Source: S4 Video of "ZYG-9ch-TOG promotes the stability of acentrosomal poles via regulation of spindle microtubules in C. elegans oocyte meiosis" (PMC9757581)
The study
Oocyte spindles have no centrosomes. The authors use an auxin-inducible degron to remove ZYG-9 within minutes from spindles that have already formed, and test what it does in them.

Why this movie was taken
It is the no-auxin control for the acute depletion movies. An oocyte arrested in Metaphase I by emb-30(RNAi) was dissected into control Meiosis Medium (vehicle, no auxin) and filmed immediately. Left panel: mCherry::tubulin (microtubules). Right panel: degron::GFP::ZYG-9, tagged at the endogenous locus, in the same oocyte. Both are shown in grey. Live spinning disk confocal imaging; each frame is a maximum intensity projection of a z-stack with 1 µm steps. The printed clock (min:sec) runs from 00:00 to 16:00 over 33 frames, so about 30 s apart. Scale bar 5 µm. The spindle is free to change its orientation relative to the viewer.

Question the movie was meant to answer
Without auxin, what happens over time to the shape, length and poles of the arrested spindle, and to the ZYG-9 signal on it?

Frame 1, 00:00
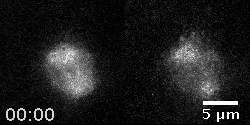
The oocyte holds a bipolar meiotic spindle that must keep its shape without centrosomes. From other work, oocyte microtubules are nucleated around the chromosomes, and motors and crosslinkers sort their minus ends outward and gather them into poles. Loss of EMB-30, an APC/C subunit, blocks anaphase onset, so the spindle should stay in metaphase, yet tubulin at such poles exchanges with a half-time near 11 s (PMC11398696), so a stable shape is a steady state and not a fixed scaffold. ZYG-9 belongs to the ch-TOG family, whose TOG domains bind tubulin and usually promote microtubule growth, although losing it in worm oocytes raises microtubule levels and destabilises poles (PMC9851561). Here, with no auxin, ZYG-9 should persist, so any change reflects arrest, dissection and imaging alone.

At the start the spindle is already built and bipolar. Tubulin forms a short, broad body, roughly 8 µm long, densest toward its two ends and dimmer across the middle, where the unlabelled chromosomes presumably sit. ZYG-9 concentrates at both poles more sharply than tubulin does, with weaker signal along the spindle between them. One pole is broad and rich in ZYG-9, the other more compact; this could be real asymmetry or a tilted spindle, since the projection flattens depth. A few faint ZYG-9 specks lie just outside the broad pole, possibly on small microtubule assemblies or in the nearby cytoplasm.

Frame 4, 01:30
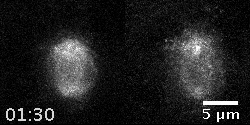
The spindle keeps its architecture while turning as a unit, so the first 90 seconds without auxin show reorientation rather than remodelling. Its long axis swings by roughly 30°, mostly after 00:30, yet tubulin still forms a body about 8 µm long with a dense band at each end. Cytoplasmic movement after dissection or pulling on the spindle by motors could turn it; this movie cannot separate them.

ZYG-9 remains on the spindle. At the richer pole its broad patch resolves by 00:30 into brighter clusters, then into one compact focus within a dimmer cap. Microtubule ends may be gathering more tightly there, but rotation could also bring a pole into a more edge-on view, so the breadth noted at the start was not a fixed feature. The opposite pole keeps its ZYG-9, though fainter at 01:30; with the richer pole still bright, that does not look like general loss of the protein, and tilt or turnover may explain it.

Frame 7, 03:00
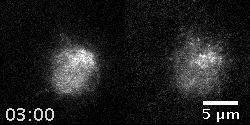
The spindle keeps turning, and by 03:00 it probably also tips partly toward the viewer. From 02:00 its axis swings by another 30° or so, and the tubulin outline goes from an elongated barrel to a nearly round body. Real shortening could do this through net microtubule loss or inward sliding, but tilt fits better: the shape changes along with the rotation, and the ZYG-9-rich pole brightens in tubulin rather than losing polymer. The far pole loses its distinct dense band, as expected if it now lies deeper or overlaps the spindle body.

ZYG-9 travels with the richer pole, so it stays attached to the spindle. Its compact focus spreads into a broader cluster by 02:30, with fainter specks beside it, which weakens the earlier idea that this pole was steadily tightening. ZYG-9 at the opposite pole is now diffuse, and tilt makes its amount there hard to judge. Neither pole has visibly come apart.

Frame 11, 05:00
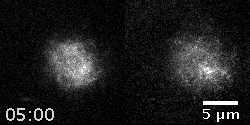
The spindle stays tipped and keeps reorienting, with no clear sign that it is coming apart. Its ZYG-9-rich pole moves around the spindle body in the same rotational direction as before, through roughly 80–100° by 05:00. That pole now lies about 1.5 µm from the body's centre, well inside the tubulin outline, which strengthens the earlier reading of a partly end-on spindle. In that view a small wobble of the axis looks like a large swing, so the real rotation may be modest. The outline stays rounded and about 7 µm across, so this view cannot show whether spindle length has changed.

ZYG-9 still marks a bright pole: it gathers into a focus by 04:00, then spreads into a short band, and by 05:00 forms a focus with a streak reaching outward. Tubulin is also locally dense there at 05:00, so microtubules and polymerase remain together. The band and streak probably reflect viewing angle, though shifting microtubule bundles could contribute. The opposite pole remains unresolved.

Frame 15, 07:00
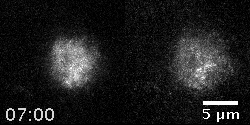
The spindle remains one compact body and keeps a recognisable ZYG-9-rich pole, although that pole's ZYG-9 becomes less tightly gathered. At 05:30 the protein forms a compact cluster beside a dense tubulin band near the spindle edge. From 06:00 it stretches, breaks into a dimmer, patchy field by 06:30, and forms an irregular band by 07:00. Tubulin at this pole changes in parallel, extending along the spindle side into a dense tip at 06:30, so ZYG-9 is still associated with dense microtubules. Outside the pole, a faint ZYG-9 fringe with a trace of tubulin persists through 06:00, probably splayed microtubule ends or short outer microtubules. A separate short tubulin streak lies in the cytoplasm at 05:30–06:30, so not every microtubule here belongs to the spindle.

Continued turning of a tilted pole probably accounts for much of the change, since the dense region keeps moving around the body in the same direction. Real loosening of microtubule ends is also possible. The dimmer ZYG-9 peak reflects spreading or overlap in depth more than loss: ZYG-9 summed over the spindle and its surroundings does not fall across the interval. The tubulin outline stays about 7 µm across, which argues against gross disassembly but does not give the true pole-to-pole length. The opposite pole still cannot be resolved with confidence.

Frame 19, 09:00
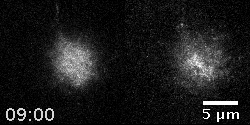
The spindle probably now points almost straight at the viewer: its ZYG-9-rich pole slides from about 1 µm off the centre of the tubulin body at 07:30 to almost over the centre by 09:00. The body is then about 7 by 6 µm, little longer than the spindle is wide in side view, and tubulin becomes even across it, as expected looking down the axis with one pole in front of the other. Collapse to a single pole could look similar, and this interval alone cannot exclude it.

At that pole, ZYG-9 gathers into a compact patch at 07:30 and a short band at 08:00, then spreads by 09:00 into a slanted band about 4 µm long. Its renewed brightness argues against lasting ZYG-9 loss as the cause of the earlier dimming, though some splaying of the pole remains possible.

A thin tubulin fibre, faint at 08:30, reaches at least 4–5 µm out from one edge at 09:00 and leaves the field, so its outer end is never seen. It could be a bundle growing from the spindle, a bundle turned into view, or a cytoplasmic bundle touching the edge. A ZYG-9 spot lies on its path near the spindle, suggesting that the polymerase binds it, but one frame cannot show whether it drives growth.

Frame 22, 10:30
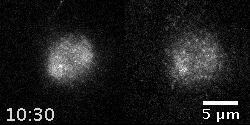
The ZYG-9-rich pole crosses the middle of the spindle body and moves out to the other side, from nearly central at 09:00 to about 2 µm off centre by 10:30. That is how a pole would move if the spindle swung through an end-on view and began to lie down the opposite way. The spindle is visibly bipolar again by 10:30: tubulin is dense at two opposite sides, about 4 µm apart, with a dimmer middle where the unlabelled chromosomes probably sit. Its two ends therefore probably persisted through the rounded views, supporting tilt over collapse, though residual tilt still hides the true length.

ZYG-9 gathers from a slanted band into a compact cluster by 10:00, alongside dense tubulin, and both stay paired at one pole at 10:30. The opposite pole carries only diffuse ZYG-9. The peak dims at the end while ZYG-9 summed over the spindle hardly changes, so spreading or tilt is likelier than loss.

Several ZYG-9 spots line the outer fibre at 09:30, strengthening the case that the polymerase binds it. By 10:30 the fibre has changed angle and has no clear link to the spindle, so it may be a neighbouring cytoplasmic bundle. A short tubulin projection from the spindle at 10:00 carries a ZYG-9 patch at its tip; neither is distinct by 10:30, through shrinkage or turning.

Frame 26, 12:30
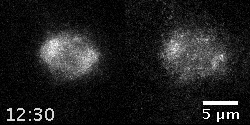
The spindle returns to an elongated, clearly two-poled form, probably as it rolls back toward the focal plane. Its axis turns by about 50° while tubulin lengthens from a blocky body of about 7 µm at 11:00–11:30 to about 8.5 µm by 12:30, close to its starting length. Real elongation could contribute, but simultaneous turning and recovery of the original shape favour tilt. The earlier rounding therefore need not have been lasting shortening.

Tubulin at the richer pole is a broad band along one side from 11:00, with two dense corners at 12:00, then gathers mainly into one cap by 12:30. This may be transient splaying and refocusing, or one wide pole seen from changing angles. The dimmer middle fits microtubules displaced by unlabelled chromosomes.

ZYG-9 now marks both poles: a spot appears at the formerly diffuse pole at 12:00 and becomes a distinct cluster by 12:30. That pole probably kept its ZYG-9 while hidden by tilt, though fresh recruitment is possible.

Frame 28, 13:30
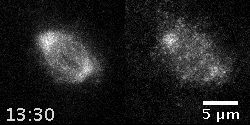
The spindle now shows two well-separated poles in a longer view than any before, so its bipolar architecture has lasted over 13 minutes without auxin. Between 12:30 and 13:30 its axis turns by roughly 15–25°, the body lengthens from about 8 to 9 µm without narrowing, and the distance between dense tubulin regions rises from about 5 to nearly 7 µm. The start showed those regions only 4.5–5 µm apart. Rolling toward the focal plane probably explains most of this, meaning the first view was itself tilted, although lengthening by sliding or net growth of microtubules could add to it. Tubulin is also more polarised: the middle has about half the density of the poles, against about 70% at the start. A flatter view would lower overlap there, but gathering of microtubules toward the poles is possible too. Dense tubulin still sits at both ends, with no split that would suggest escape into anaphase.

The poles remain unequal. Tubulin forms a compact cap at the richer pole and a broader oblique band at the other, so some of the asymmetry noted at the start is probably real. ZYG-9 gathers into a tight focus within the cap and stays in a looser cluster at the opposite pole, clearest at 13:00. Its presence at both poles in this clearer view further supports the idea that tilt, rather than loss, had hidden one of them.

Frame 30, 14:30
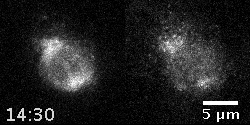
The spindle stays bipolar while it turns again and probably begins to tip back out of the focal plane. Its axis swings by about 15°, and the distance between its dense tubulin poles falls from about 7 to 6 µm as the body becomes broader and rounder. Real shortening by inward sliding or net microtubule loss is possible, but both poles stay dense in tubulin, and the same rounding reversed earlier, so tilt fits better.

The poles change in opposite ways. At the richer pole, ZYG-9 goes from a tight focus to an elongated cluster at 14:00 and a patch about 3 µm wide at 14:30, while tubulin spreads from a cap into a wedge reaching along the spindle side. At the other pole, ZYG-9 gathers into a more distinct spot within dense tubulin. Turning could present one pole more broadly and the other more edge-on, though shifting microtubule bundles may contribute. Neither pole loses its ZYG-9.

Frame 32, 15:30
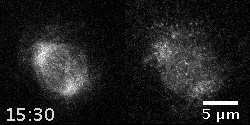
The spindle holds its bipolar form through this minute, so after more than 15 minutes in arrest without auxin it shows neither collapse nor anaphase-like separation. Its dense tubulin poles stay about 6 µm apart while the axis only wobbles by about 10° each way, so the tipping suggested at 14:30 did not continue. At the richer pole, tubulin forms a slanted band across the end at 15:00, with faint fibres fanning out beyond it, and lies along the spindle side by 15:30; the opposite pole broadens at 15:00, then gathers into an oblique band. These changes fit wide poles seen from shifting angles, with some possible bundle rearrangement.

ZYG-9 remains at both poles, but it becomes less concentrated. Its peak at the richer pole falls by about a quarter, and the opposite pole's spot persists at 15:00 and then spreads into a diffuse band. Over the same minute ZYG-9 summed over the spindle and its surroundings changes by only about 5%, while a loose halo of ZYG-9 specks lies around the richer pole. The protein has therefore mainly spread out, perhaps along short outer microtubules or because the pole is seen more broadly; bleaching or loss is not needed to explain it. Tubulin peaks weaken only slightly.

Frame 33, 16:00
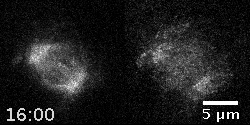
The spindle ends the movie bipolar, still in a metaphase-like form after 16 minutes without auxin. Its dense tubulin poles lie about 6.5 µm apart, little changed from 15:30, while the axis turns roughly 10°. A thin microtubule bundle now curves along one side into a pole, around a dimmer interior where the unlabelled chromosomes probably lie.

ZYG-9 regathers at the pole where it had spread into a diffuse band. The once richer pole keeps its cluster but does not regain its tight focus, so the two poles now carry similar ZYG-9 peaks. Total ZYG-9 around the spindle is unchanged, so the lower peak is redistribution or viewing angle more than loss, and bleaching is not evident. Just beyond the once richer pole, a short ZYG-9 streak matches a faint tubulin patch, probably a small microtubule assembly carrying the polymerase; a fainter arc of ZYG-9 specks lies on another side of that pole.

Arrest and imaging alone therefore caused no lasting collapse, pole loss or clear shortening here, providing the baseline for acute ZYG-9 removal.

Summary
The oocyte keeps a bipolar spindle without centrosomes. From other work, motors and crosslinkers sort microtubules nucleated near chromosomes and gather their ends into poles, where tubulin exchanges within seconds (PMC11398696). ch-TOG proteins usually promote microtubule growth, but losing ZYG-9 in worm oocytes raises microtubule levels and destabilises poles (PMC9851561). With emb-30 depleted, the oocyte should stay in metaphase, and it shows no anaphase-like separation in 16 minutes.

At 00:00 tubulin and ZYG-9 are already concentrated at two unequal poles. The spindle then turns and by 03:00 looks rounder, about 7 µm across. The ZYG-9-rich pole circles inside the tubulin outline, lies over its centre at about 09:00 and comes out on the other side by 10:30, when two tubulin ends reappear. This is best explained by a spindle swinging through an end-on view. ZYG-9 marks both poles by 12:30, and from 13:30 to 16:00 the spindle lies in its longest, clearest side view. Reversible tilt explains the rounding better than collapse and rebuilding.

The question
Without auxin, the spindle stays bipolar and ZYG-9 stays on it, enriched at both poles whenever both can be resolved. Summed over the spindle, ZYG-9 shows no net fall (within about 15% of its starting level throughout), although display processing could hide slow bleaching. In the auxin movie, ZYG-9 on the spindle drops by nearly half in 3 minutes and to about a quarter by 6 minutes, while tubulin does not fall. Late in this movie ZYG-9 becomes less concentrated: its peak at the richer pole falls by about a quarter between 13:30 and 16:00 with the total unchanged, so spreading or viewing angle, and not loss, lowers it.

The answer is clear for survival of bipolarity and ZYG-9, but partial for length and pole shape. Tubulin poles are roughly 4.5 µm apart at 00:00 and about 6.5 µm at 13:30 and 16:00; the whole body goes from about 8 to 9 µm. There is no net shortening, but tilt prevents telling whether the spindle lengthened. Tubulin in the middle falls from about 70% to 50% of pole density, which may be flatter viewing or real gathering at poles. From 03:00 to 10:00, brief pole splaying cannot be excluded. This is one oocyte.

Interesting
1. In the clearer side views (00:00, 13:30, 16:00), ZYG-9 peaks lie roughly 0.5–1 µm farther out than tubulin peaks, at both ends. In the ASPM-1 control movie the pole signal, which also includes tagged ZYG-9, lies about 1 µm outside the tubulin peaks. ZYG-9 may therefore favour the outermost pole, where minus ends should gather, although polymerases usually act at plus ends. Moderate confidence; a simple channel shift would not displace both outward. Bead-registered super-resolution imaging of ZYG-9 with ASPM-1 in separate colours would test it.

2. ZYG-9 specks and streaks lie outside the spindle. About a third sit on locally raised tubulin, far more than chance, including the fibre at 09:30 and the streak at 16:00; others have no visible partner. They could be small microtubule assemblies or microtubule-free ZYG-9 clusters. Moderate confidence for the matched ones, low for the rest; faster imaging with a brighter tubulin label, with and without nocodazole, would separate these.

3. The arrested spindle turns repeatedly, which could reflect cytoplasmic flow, weak cortical anchoring or dissection. The ASPM-1 control spindle also turns, by about 35° in 10 minutes, so turning is not unique to this oocyte; its cause is unknown. Tracking yolk granules alongside labelled chromosomes and cortex, in dissected and in utero oocytes, would help.

